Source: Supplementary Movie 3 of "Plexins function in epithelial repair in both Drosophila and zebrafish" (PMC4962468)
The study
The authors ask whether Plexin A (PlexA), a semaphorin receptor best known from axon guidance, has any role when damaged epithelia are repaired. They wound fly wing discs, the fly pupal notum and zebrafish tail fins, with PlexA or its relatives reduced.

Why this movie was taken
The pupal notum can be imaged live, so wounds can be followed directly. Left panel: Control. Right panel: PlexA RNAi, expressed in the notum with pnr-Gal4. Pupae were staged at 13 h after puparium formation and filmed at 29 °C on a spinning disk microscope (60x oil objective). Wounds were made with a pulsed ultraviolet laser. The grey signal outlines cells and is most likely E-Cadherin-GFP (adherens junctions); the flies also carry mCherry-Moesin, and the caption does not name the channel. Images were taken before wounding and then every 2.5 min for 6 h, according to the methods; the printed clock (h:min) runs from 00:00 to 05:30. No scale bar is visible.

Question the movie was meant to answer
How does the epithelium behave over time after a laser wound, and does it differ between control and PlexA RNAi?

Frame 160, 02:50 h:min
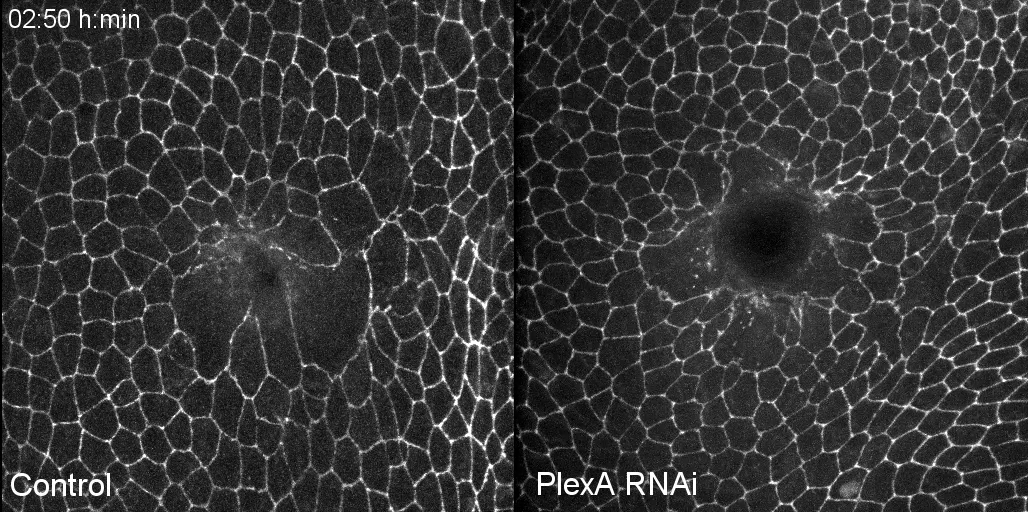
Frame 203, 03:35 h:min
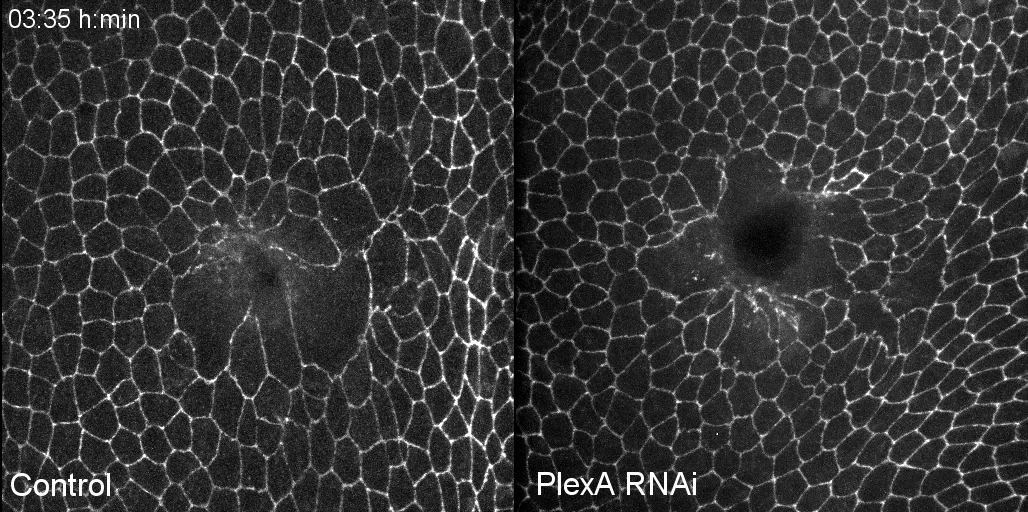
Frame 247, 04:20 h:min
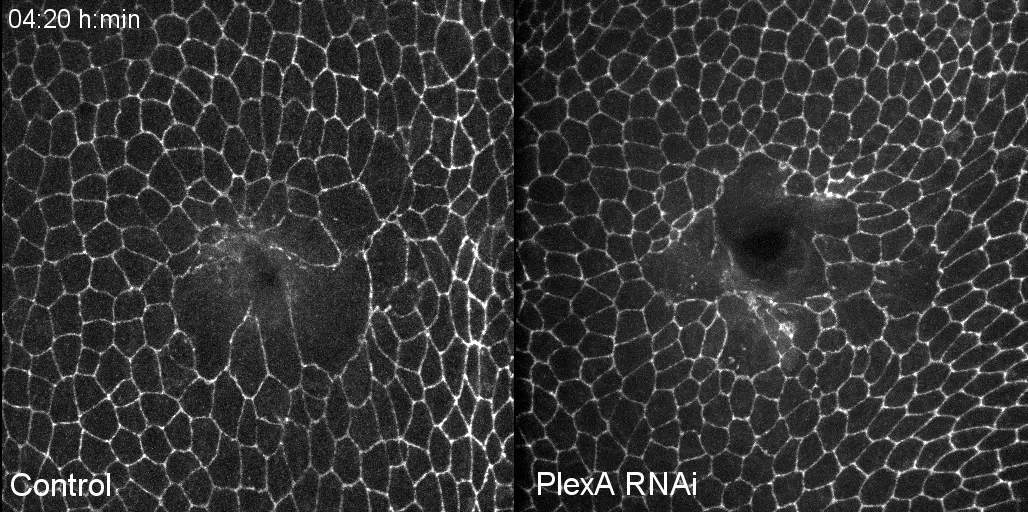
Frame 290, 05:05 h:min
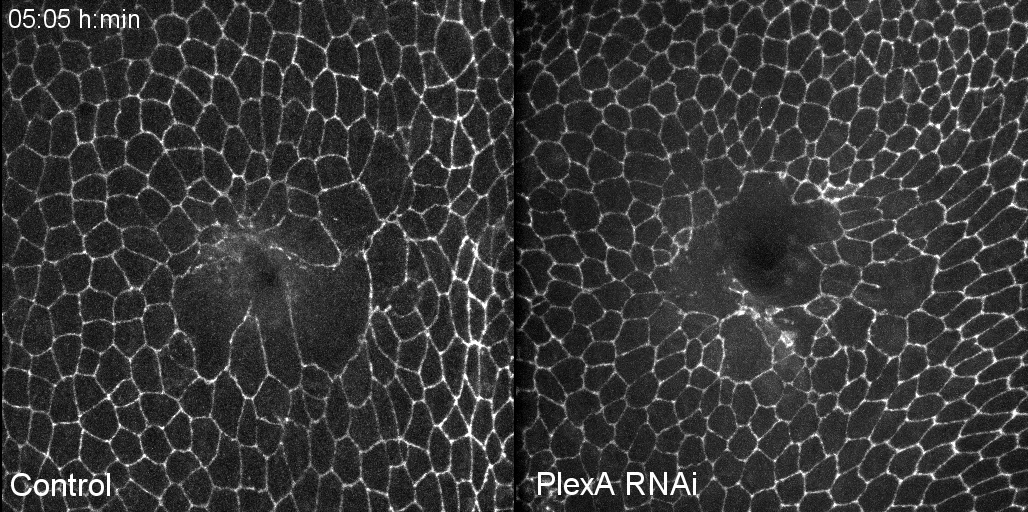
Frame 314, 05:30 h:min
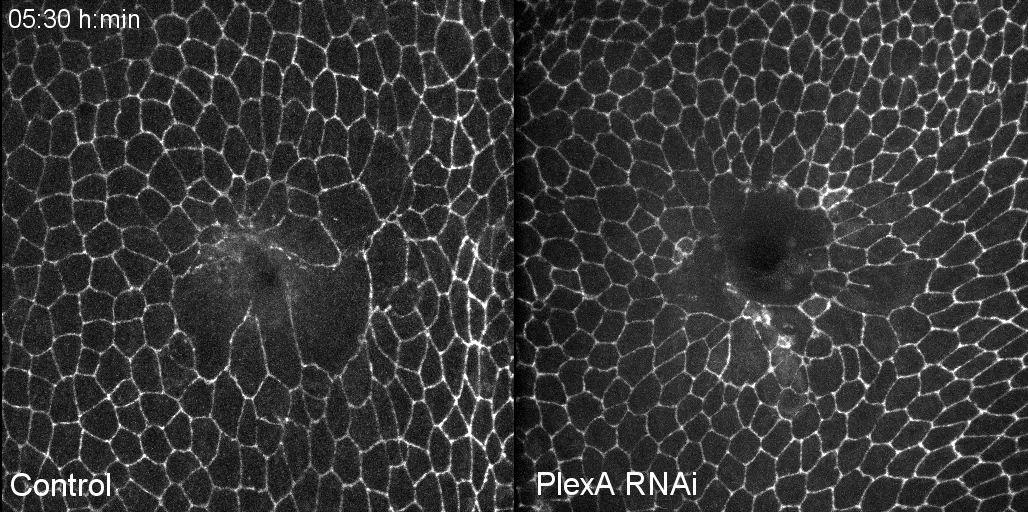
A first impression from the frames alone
A junction-free territory forms late and away from the wound edge. From about 03:10 junctions between intact cells become ragged stubs and vanish, leaving a broad profile separated from the gap by outlined cells. It persists and later contains a junction that ends freely. Other work places most wound-induced border loss within the first hour (PMC13597085), so loss starting about three hours later and not touching the rim suggests either a second wave of fusion or local failure of E-Cadherin under renewed pulling. It coincides with the faster contraction of the surrounding sheet. Both the timing and its link with tension are unexplained.

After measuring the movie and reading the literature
A cell near the wound outgrows shrinking neighbours
The broad patch beside this fly wound is one already large, outlined cell that grows about fourfold while two of its seven traced neighbours shrink away; this resembles published wound-induced cell fusion, but fusion could not be tested here and ordinary cell extrusion remains possible.

Fusion could not be tested here: the movie shows only junctions in projection, and its control half is a still image from about 02:15. What follows separates what is seen from what is inferred, for one profile in one animal.

The reader saw a junction-poor profile behind the wound edge and read it as junction loss starting near 03:10, by a second wave of fusion or by E-Cadherin failure under tension. The profile is real, its history is different. It is one outlined cell from before the wound (955 px2 against a median of 645) that reaches 2242 px2 by 02:30, 2967 by 03:10 and about 4000 after 04:35. Growth does not jump or speed up at 03:10.

Around it, small cells disappear. Of 31 other cells tracked in the same window from 01:05, 22 reach 04:10 with at least 83% of their area, 4 shrink strongly, and 5 are unresolved. Of the large cell's 7 traced neighbours, 2 shrink away, 4 persist and 1 is unresolved. The ragged stubs at 03:10 lie about where the first vanished. A free-ending junction appears about 03:50 and lasts to the end; signal beyond its tip is near background in 4 of 4 frames.

Several measurements limit this reading. The two vanished neighbours supply about 38% of the area gained, so spreading or untraced cells must add the rest. One of the 4 shrinking cells is not beside the large cell. A wound-side border thins almost to background for 3 px at 04:00 and 04:10, so a short local loss is possible.

The pattern matches a published one. In laser-wounded nota, apical shrinking marks cell fusion, begins after most border breakdown, and fusion continues beyond 300 min (PMC13597085). The reader's timing puzzle comes from the border-breakdown half of that result. The chief rival is extrusion: the source paper itself plots about 20-31% of unwounded midline cells extruding in 12 h (Supplementary Fig. 5c), and 4 of 31 cells is too few to distinguish. I put fusion of the two neighbours at about 60%.

Tension was not measured, and nothing late can be assigned to PlexA loss. The source figures I opened (Figs 2, 4, 5, Supplementary Fig. 5) do not show this. What is left as new is one long-lived free-ending junction, n = 1.

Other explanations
1. A and B extrude and T spreads (about 30%). For: Supplementary Fig. 5c plots about 20-31% of unwounded midline cells extruding in 12 h (2 control, 3 PlexA RNAi animals; values read from the plot). Here 4 of 31 tracked cells (13%) shrink in about 3 h, too few to separate from that rate, and T may not be at the midline. Also, much of T's gain needs spreading anyway. Against: in PMC13597085 shrinking cells followed near notum wounds fused.

2. Local E-Cadherin failure or a short border loss with membranes intact (about 7%). For: reduced cadherin-GFP recovery in PlexA RNAi (Fig. 5e); brief thinning near 04:00. Against: 4 of 7 neighbours keep their outline and T's growth does not speed up at 03:10. Tension was not measured.

3. A second wave of border breakdown (under 3%). Against: no jump in T's area at 03:10.

4. Focus, bleaching or display artefact (under 1%). Against: 22 of 31 cells stay outlined at stable area.

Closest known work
PMC13597085 (opened). Same: laser-wounded pupal notum, small cells shrinking apically next to enlarging cells for hours, similar distance. It says border breakdown is mostly in the first hour but apical shrinking starts later, and fusion continues beyond 300 min, which answers the timing puzzle. Three cells mixed cytoplasm without fusing and are interpreted as aborted fusions. Differs: not PlexA RNAi; fusion was tested there and not here; no lasting free-ending junction in the passages I read. Left as new: only that stub, n = 1.

PMC10943363 (search entry only): nuclei near notum wounds reach about 8C. PMC7655102 (search entry only): cytoplasm sharing without membrane breaching in another tissue.

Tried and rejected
- Plain watershed of T over-split after about 02:55; merging across weak edges tracks it, with one clear leak.
- Full opening of T into its wound-side neighbour: 3 px below threshold at 04:00 and 04:10, never at background.
- Early border loss near 01:45: a short spur retracts while the neighbour's outline stays whole.
- Showing that shrinking is specific to T's neighbours: not established; 1 of 4 shrinking cells is elsewhere and 5 of 31 tracks are unresolved.
- Excluding extrusion by rate: not possible at 4 of 31 cells against the published midline rate.
- Late control comparison: impossible.
- Literature searches for late junction loss and free-ending junctions found nothing closer.

